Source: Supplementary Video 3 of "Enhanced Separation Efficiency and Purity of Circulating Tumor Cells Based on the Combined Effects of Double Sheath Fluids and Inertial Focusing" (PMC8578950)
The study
The authors build a PDMS chip with two connected spiral microchannels and two sheath-fluid inlets, meant to sort cells by size using inertial focusing and deflection of the stream at a bifurcation. They test it with microspheres, spiked tumor cell lines and human blood.

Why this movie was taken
It is part of the test on clinical samples. Peripheral blood from cancer patients, diluted about 10 times, is pumped through the chip and filmed with a high-speed camera on an inverted microscope. It is bright-field, with no fluorescent marker. Printed labels name the branches: "Inner outlet" and "1st waste" at the first bifurcation, and "2nd waste" and "target outlet" at the second, shown in different parts of the movie. Frame rate and scale bar are not given; the main channel is designed 500 µm wide.

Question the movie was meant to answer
How do cells of different sizes in patient blood travel through the two bifurcations, and which outlets do they enter?

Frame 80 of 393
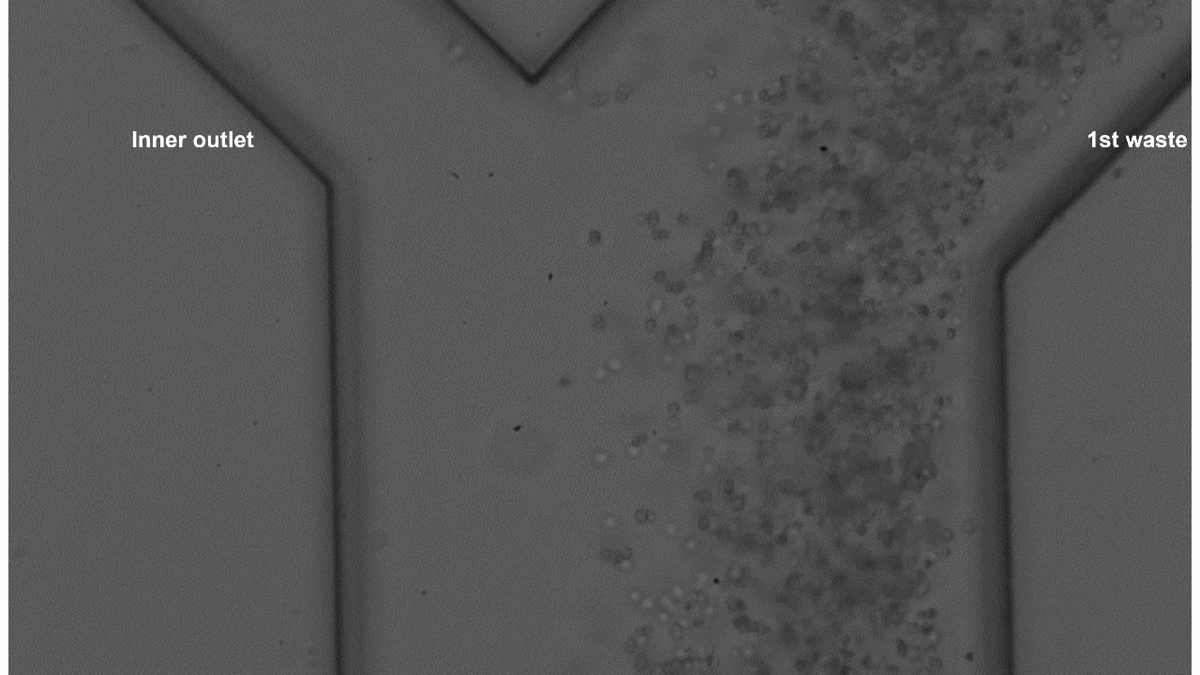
Dilute patient blood is being sorted here by size alone. Nearly all its cells are red cells, deformable discs about 8 µm across; white cells are far rarer and mostly larger, and tumor cells, if present, are rarer still. Their size is not guaranteed to stand out: median diameters of tumor cells imaged from patients ran from about 7.5 µm (colorectal) to 12.4 µm (breast), against 9.4 µm for white cells (PMC7782084). In another spiral device, inertial lift and Dean drag focus large cells near the inner wall, while smaller ones complete a circuit back to the outer wall (PMC4085042); here 900 µL/min of sheath beside 300 µL/min of sample gives the sorting a clean starting lane. The test is whether large cells leave the blood stream for the inner outlet, presumably on their way to the second bifurcation, while small ones drain to waste.

At this first bifurcation, the blood cells form a dense, broad band on the outer side that bends into the 1st waste branch. Taking the channel as 500 µm wide, most resolvable cells measure roughly 8–10 µm, consistent with red cells, though white cells cannot be excluded without a marker. Their mixed bright, dark and blurred appearance suggests they occupy several depths. The inner lane is almost cell-free, with scattered cells at the band's edge and a faint one just inside the inner branch. No clearly large cell follows the inner wall, and one frame cannot show migration.

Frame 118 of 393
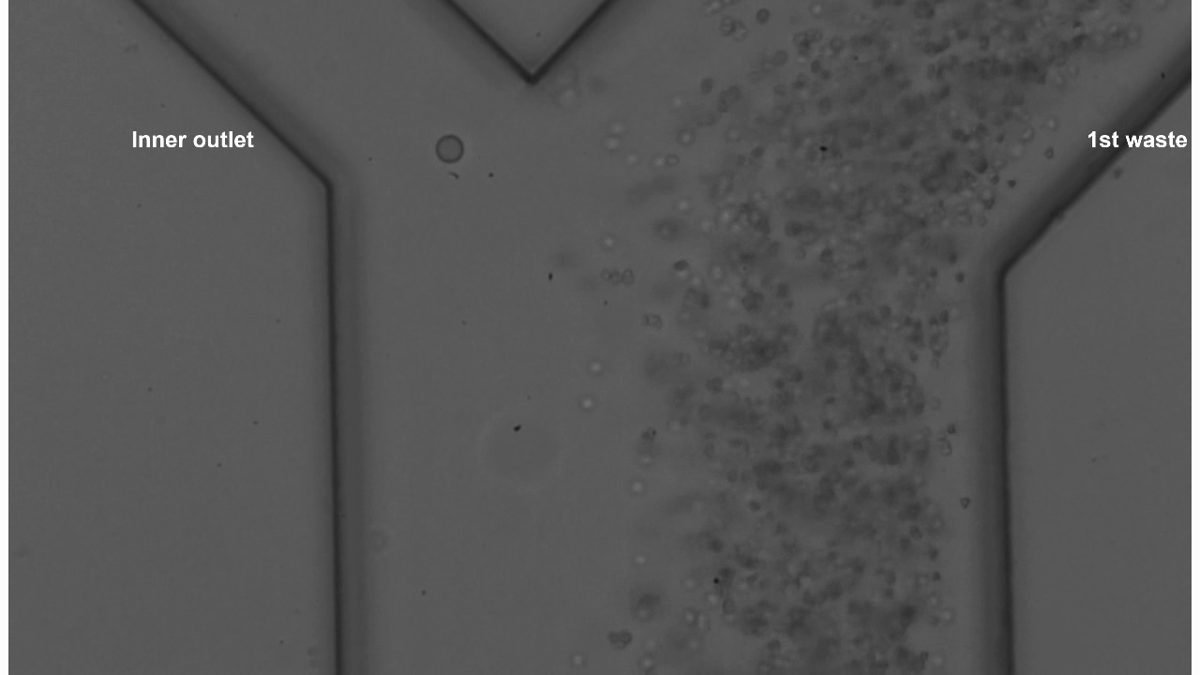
A single large cell is now being sorted away from the blood stream. It enters along the channel already well inside the cell-free lane, about 120 µm from the inner wall, holds that line at a fairly steady pace, then veers toward the inner wall at the bifurcation and reaches the mouth of the inner branch. Its lateral position was therefore set upstream, probably where inertial lift balanced Dean drag in the spiral. The fork simply divides the streamlines, with no sign of the cell steering or crossing the flow.

Scaled to the 500 µm channel, the cell is about 20 µm across, round and smooth-edged, roughly twice the diameter of its neighbours. That exceeds most white cells and is compatible with a tumor cell, but it is well above the median size of patient tumor cells and closer to cultured tumor lines, about 18–21 µm (PMC7782084). A large monocyte or, if the files were mixed up, a spiked MCF-7 cell therefore remains possible.

The dense band of mostly red cells keeps turning into 1st waste, but its inner edge leaks: one small dark cell just ahead of the large one slows at the fork tip, rounds it and slips along the wall into the inner branch. The inner outlet thus already receives small cells as well as the large one.

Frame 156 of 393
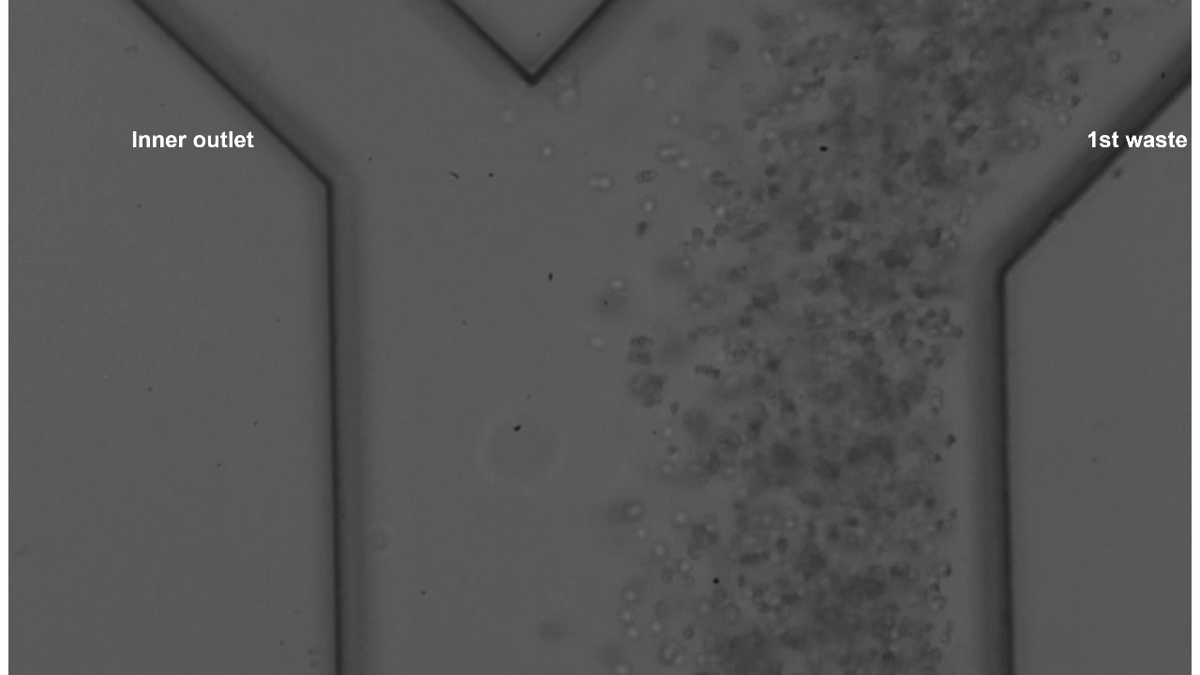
The large cell completes its sorting: from the branch mouth it travels on into the inner outlet, still round and smooth-edged, and leaves the field, carried by the inner streamlines as expected if its lane was set upstream. No second sharply seen cell of that size follows in this interval, so such cells are rare here.

The red-cell-rich band keeps draining to 1st waste, its ragged inner edge fluctuating without lasting drift. Separation is not absolute: after the large cell leaves, at least one faint, out-of-focus object slides past the fork tip and out through the inner branch. Behind it a few small cells stray ahead of the band, and one faint cell, slowed almost to a standstill where the flow divides at the tip, now lies just on the inner side of it, so it will probably slip into the inner branch too. Such leakage would give the second bifurcation something to remove.

Small clusters at the band's edge, about 20–25 µm across, may be red cells stuck together or merely overlapping in depth. They remain beside the band, so apparent size alone does not identify a large single cell.

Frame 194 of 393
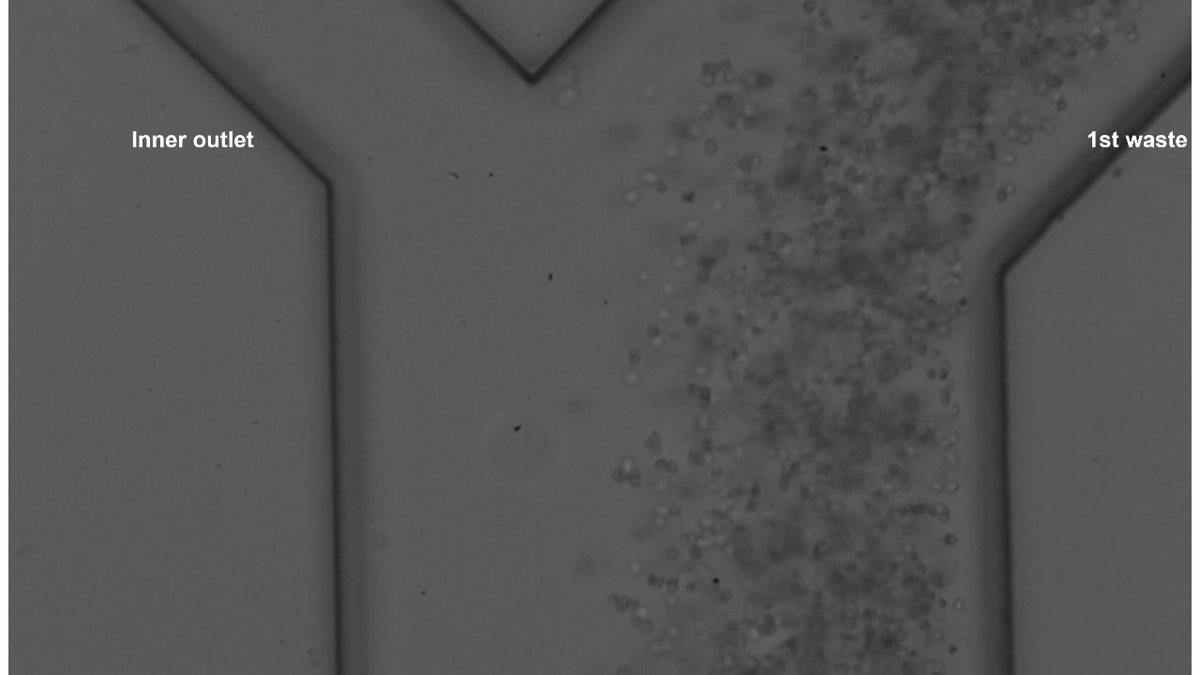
The red cells keep draining to 1st waste in a steady state, but the inner edge of their stream now leaks visibly into the inner outlet. Two small bright cells round the fork tip one after the other and leave together down the inner branch. Three dark, out-of-focus cells then follow on streamlines at the edge of the band, pass the tip on its inner side and enter the same branch. The dividing streamline therefore runs close to the band's edge, and ordinary blood cells on the wrong side of it are carried over. The dark ones resemble blurred cells within the band, so they are probably blood cells near the floor or ceiling, but their blur, about 20 µm wide, hides their true size.

Overall the stream still fills roughly the outer half of the channel, and its ragged inner edge fluctuates without creeping toward the inner wall. Small clusters at that edge stay beside the band. No second sharply seen large cell travels in the inner lane; a faint blob on the waste side of the fork tip stays put and is probably stuck material.

The band also leaves a thin, nearly cell-free gap, roughly 30 µm, along the outer wall. Wall-induced lift probably holds cells off that surface, helped by red-cell deformability, although wall shading makes the gap hard to measure.

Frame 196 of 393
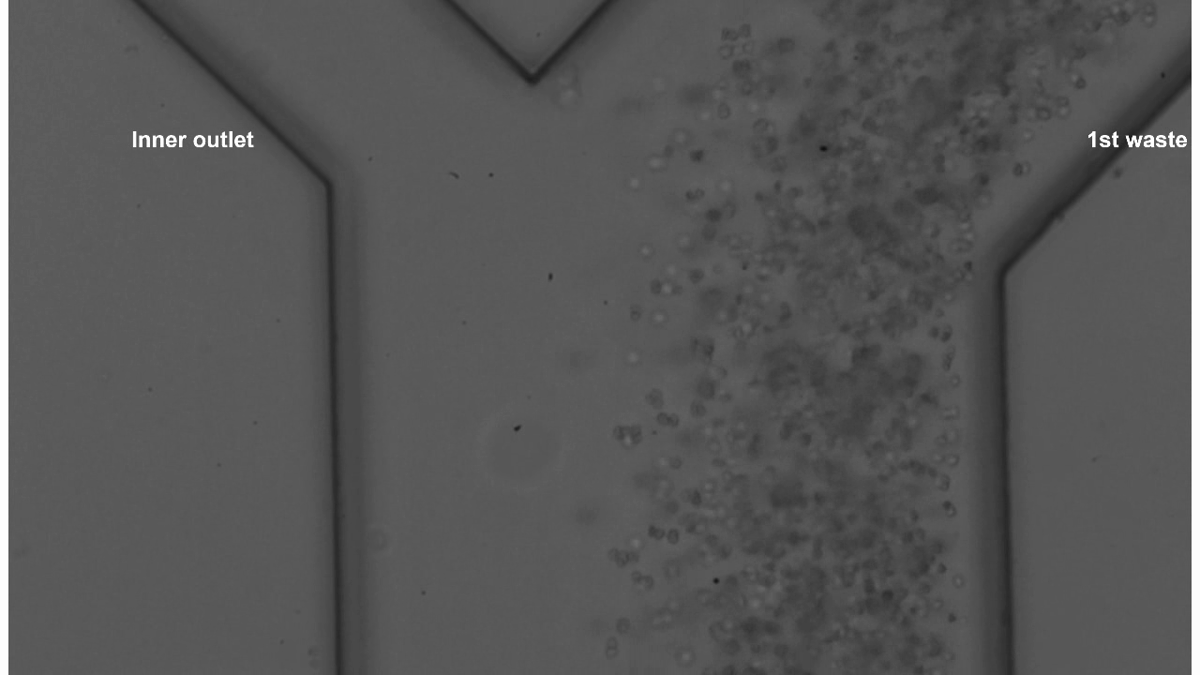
The red cells are simply being carried by the flow, and over these closely spaced frames individual cells can be followed. Pairs and small clusters of dark cells at the band's inner edge advance about 30–35 µm and mostly keep their lateral position and arrangement, so they travel as units, either stuck together or close neighbours at similar depth, with no sign of crossing streamlines. One apparent trio does not: its dark pair overtakes the bright cell it seemed joined to, so those cells were only overlapping at different depths. Near the fork, the same kind of cluster moves outward as well as forward, as the streamlines bend toward 1st waste.

Speeds differ. Dark-looking cells cover about 34 µm at the inner edge and up to about 40 µm deeper in the band, whereas several bright ones at the edge cover only 15–20 µm, and cells along the outer wall also lag at about 25 µm. This supports the earlier reading that cells occupy several depths: the slow bright ones probably lie nearer the floor or ceiling, where pressure-driven flow is slower.

The last of the out-of-focus dark cells moves on down the inner branch, so leakage continues. No large cell appears in the inner lane, and the faint object beside the fork tip again stays put, as stuck material would.

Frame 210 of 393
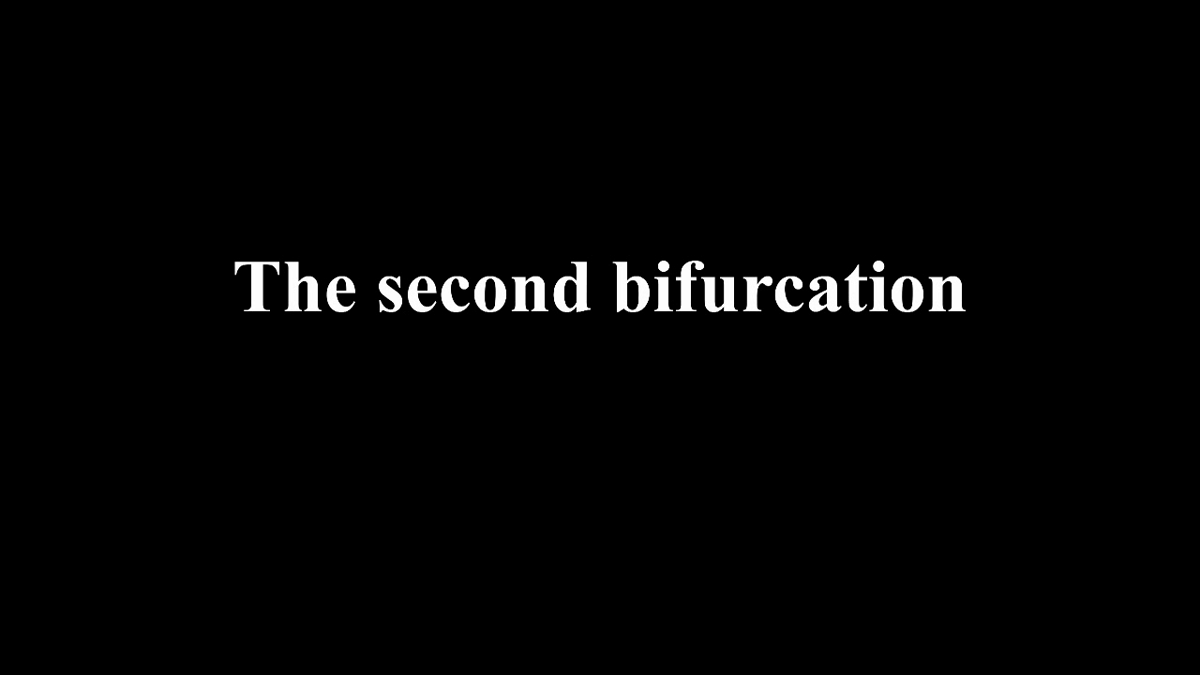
No new cell behaviour can be read here: the red cells hold exactly the same positions at every depth, then a title card introduces the second bifurcation. Such a perfect standstill is most simply a held final image, not blood stopping in the channel, since cells in a real stoppage would slow unevenly and drift.

The first fork therefore ends with the red-cell-rich band going to 1st waste and one cell of about 20 µm taking the inner outlet. That fits size-based sorting, but a single large cell cannot give a recovery rate, nor can its size establish that it is a tumor cell.

If the inner outlet feeds the second fork, the stream there should carry far fewer red cells. The test is whether large cells reach the target outlet while leaked small cells go to 2nd waste. The cut means the large cell cannot be followed from one fork to the next.

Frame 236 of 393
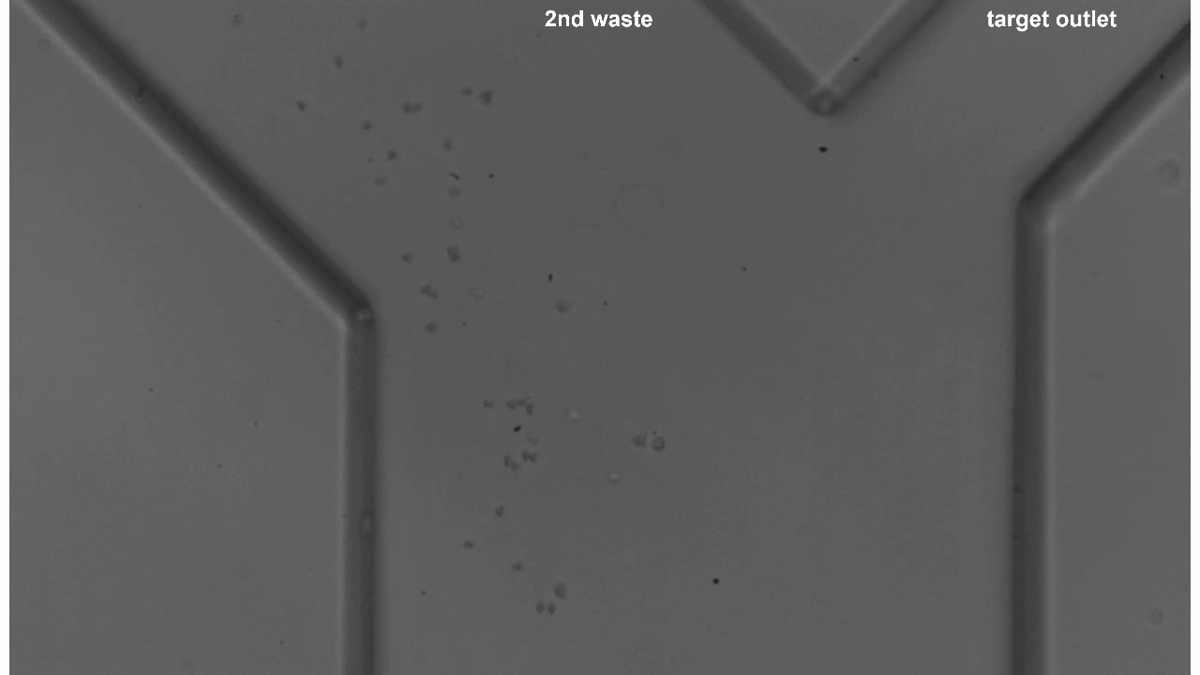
At the second bifurcation the remaining blood cells form a sparse stream leaning into 2nd waste, with the lane toward the target outlet almost free of recognisable cells. Only a few dozen cells are in view, against the dense band at the first fork. If this fork is fed by the inner outlet, most red cells have already been removed and these are the leaked remainder.

Taking the channel as 500 µm wide, most of the cells measure about 8–10 µm and lie roughly 50–150 µm from the waste-side wall, then fan into that branch. They are probably mostly red cells, with some white cells possible. Several sit in pairs or small groups; a pair nearer mid-channel, including a rounder cell of about 10 µm, is still on the waste side of the fork tip.

No clear 20 µm cell is present; a faint ring about 30 µm across is too indistinct to call one. A single frame cannot show motion, so capture at the target outlet remains untested.

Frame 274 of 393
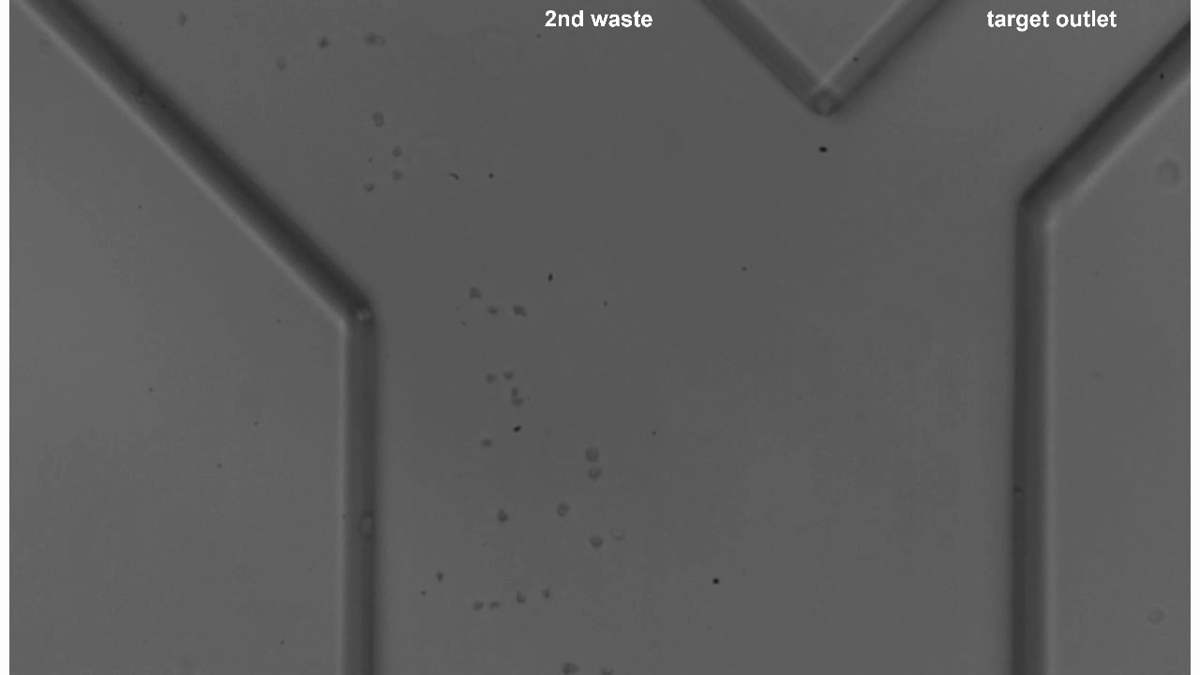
The blood cells that reached this fork are being carried out through 2nd waste, and their motion can now be followed. The pair noted nearer mid-channel, including the rounder cell of about 10 µm, advances steadily, bends toward the waste side and enters that branch. Its two cells drift apart as they go, so they were close neighbours rather than stuck together, and slightly different streamlines or depths probably spread them.

The cells arrive in loose bursts, thinning and then recovering, while their lane persists. Within it, several slightly larger, rounder cells, about 10–12 µm, now lie roughly 150–170 µm from the waste-side wall, inward of many smaller cells at about 80–120 µm. This hints at graded positioning by size, and these may be white cells, though shape alone cannot establish that.

No recognisable cell enters the target outlet in the sampled frames. Exclusion of small cells is thus supported, but capture of large cells remains untested.

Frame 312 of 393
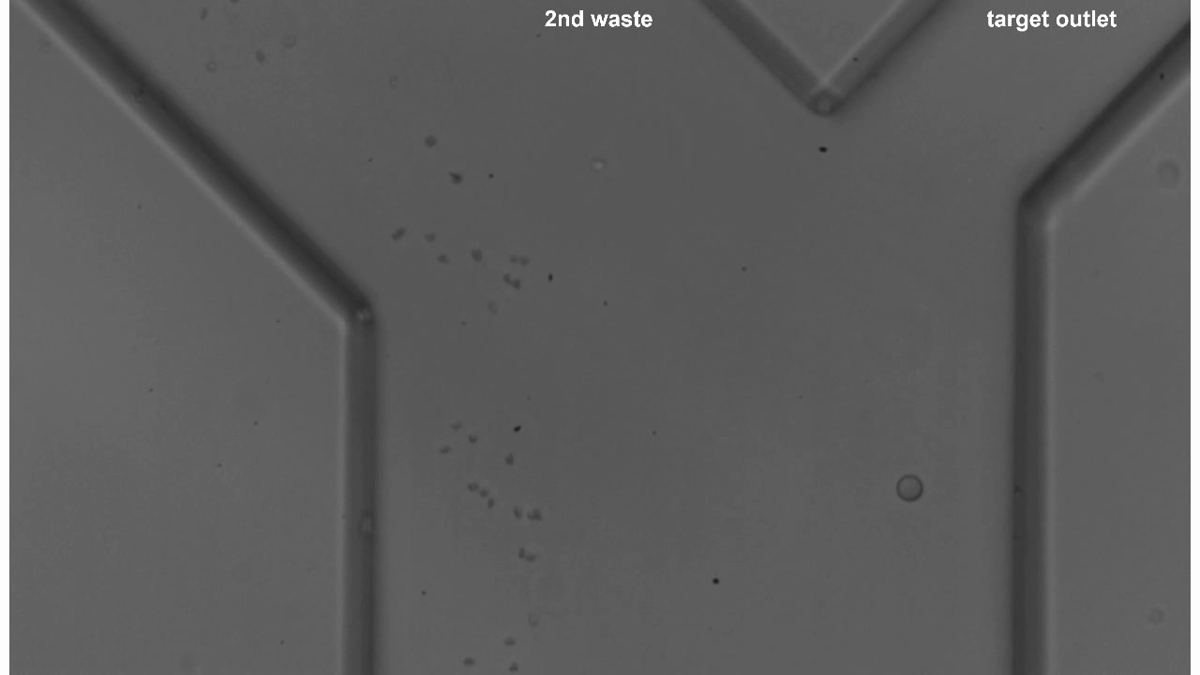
The second spiral has now delivered a large cell in a lane of its own, on the opposite side of the channel from the small blood cells. It is about 20 µm across, round and smooth-edged. It lies roughly 80 µm from the target-side wall and holds that distance while advancing about 75 µm, so its position was again set upstream, probably by the balance of inertial lift and Dean drag. It is already on the target side of the fork tip but has not reached the outlet, so capture is likely but not yet shown. Size fits a tumor cell, with the earlier alternatives still open.

Small cells, mostly about 60–130 µm from the opposite wall, keep passing into 2nd waste. Many cover 90–110 µm in the same time, so the large cell lags slightly, perhaps because it lies nearer a wall. A faint mid-channel object moves faster still, as expected where flow peaks, and bends toward waste.

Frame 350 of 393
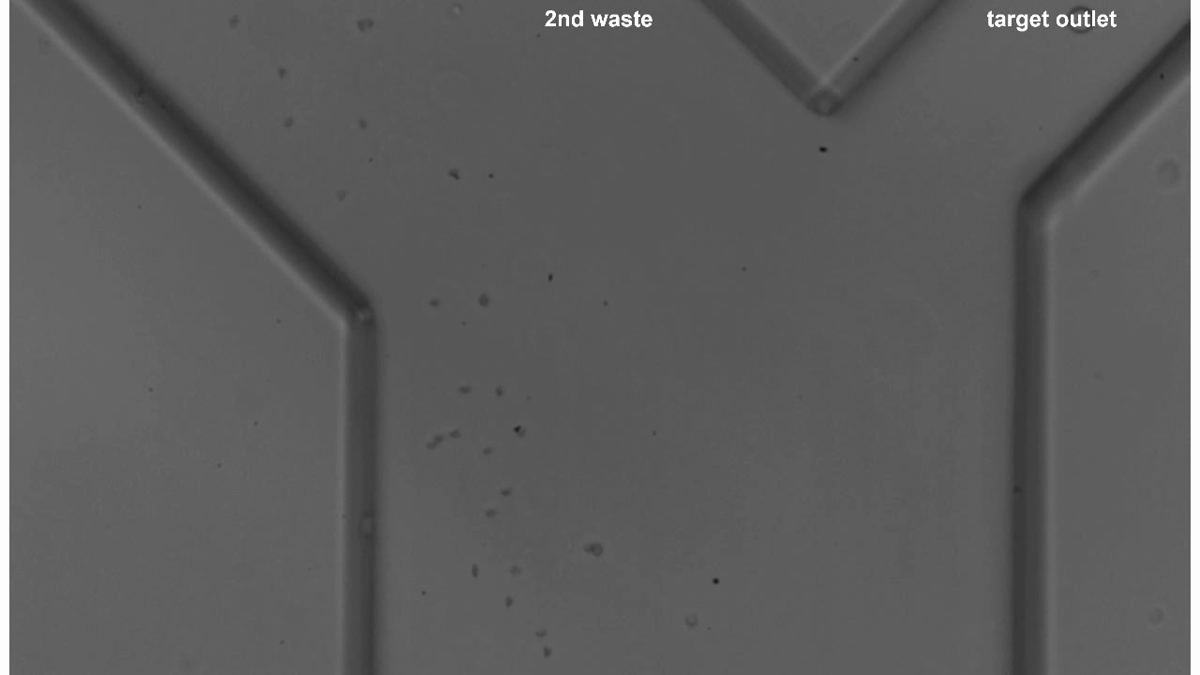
The second fork captures the large cell: it is carried into the target outlet while the small blood cells leave through 2nd waste. Still round and about 20 µm across, it holds its lane about 80 µm from the target-side wall until it nears the fork, then bends smoothly outward with the diverging streamlines. Its pace stays fairly steady, and it is last visible well inside the branch, partly behind the label. As at the first fork, its fate was apparently fixed by its upstream position. One capture shows the route, not recovery efficiency or tumor identity.

Small cells continue to clear through 2nd waste in loose bursts. A slightly larger cell or close pair, about 170 µm from the waste-side wall, also bends into that branch. Another object about 12–15 µm across now follows a similar lane, perhaps a white cell or a pair, with a fainter cell nearer mid-channel. This supports graded positioning by size, but both remain upstream of the fork.

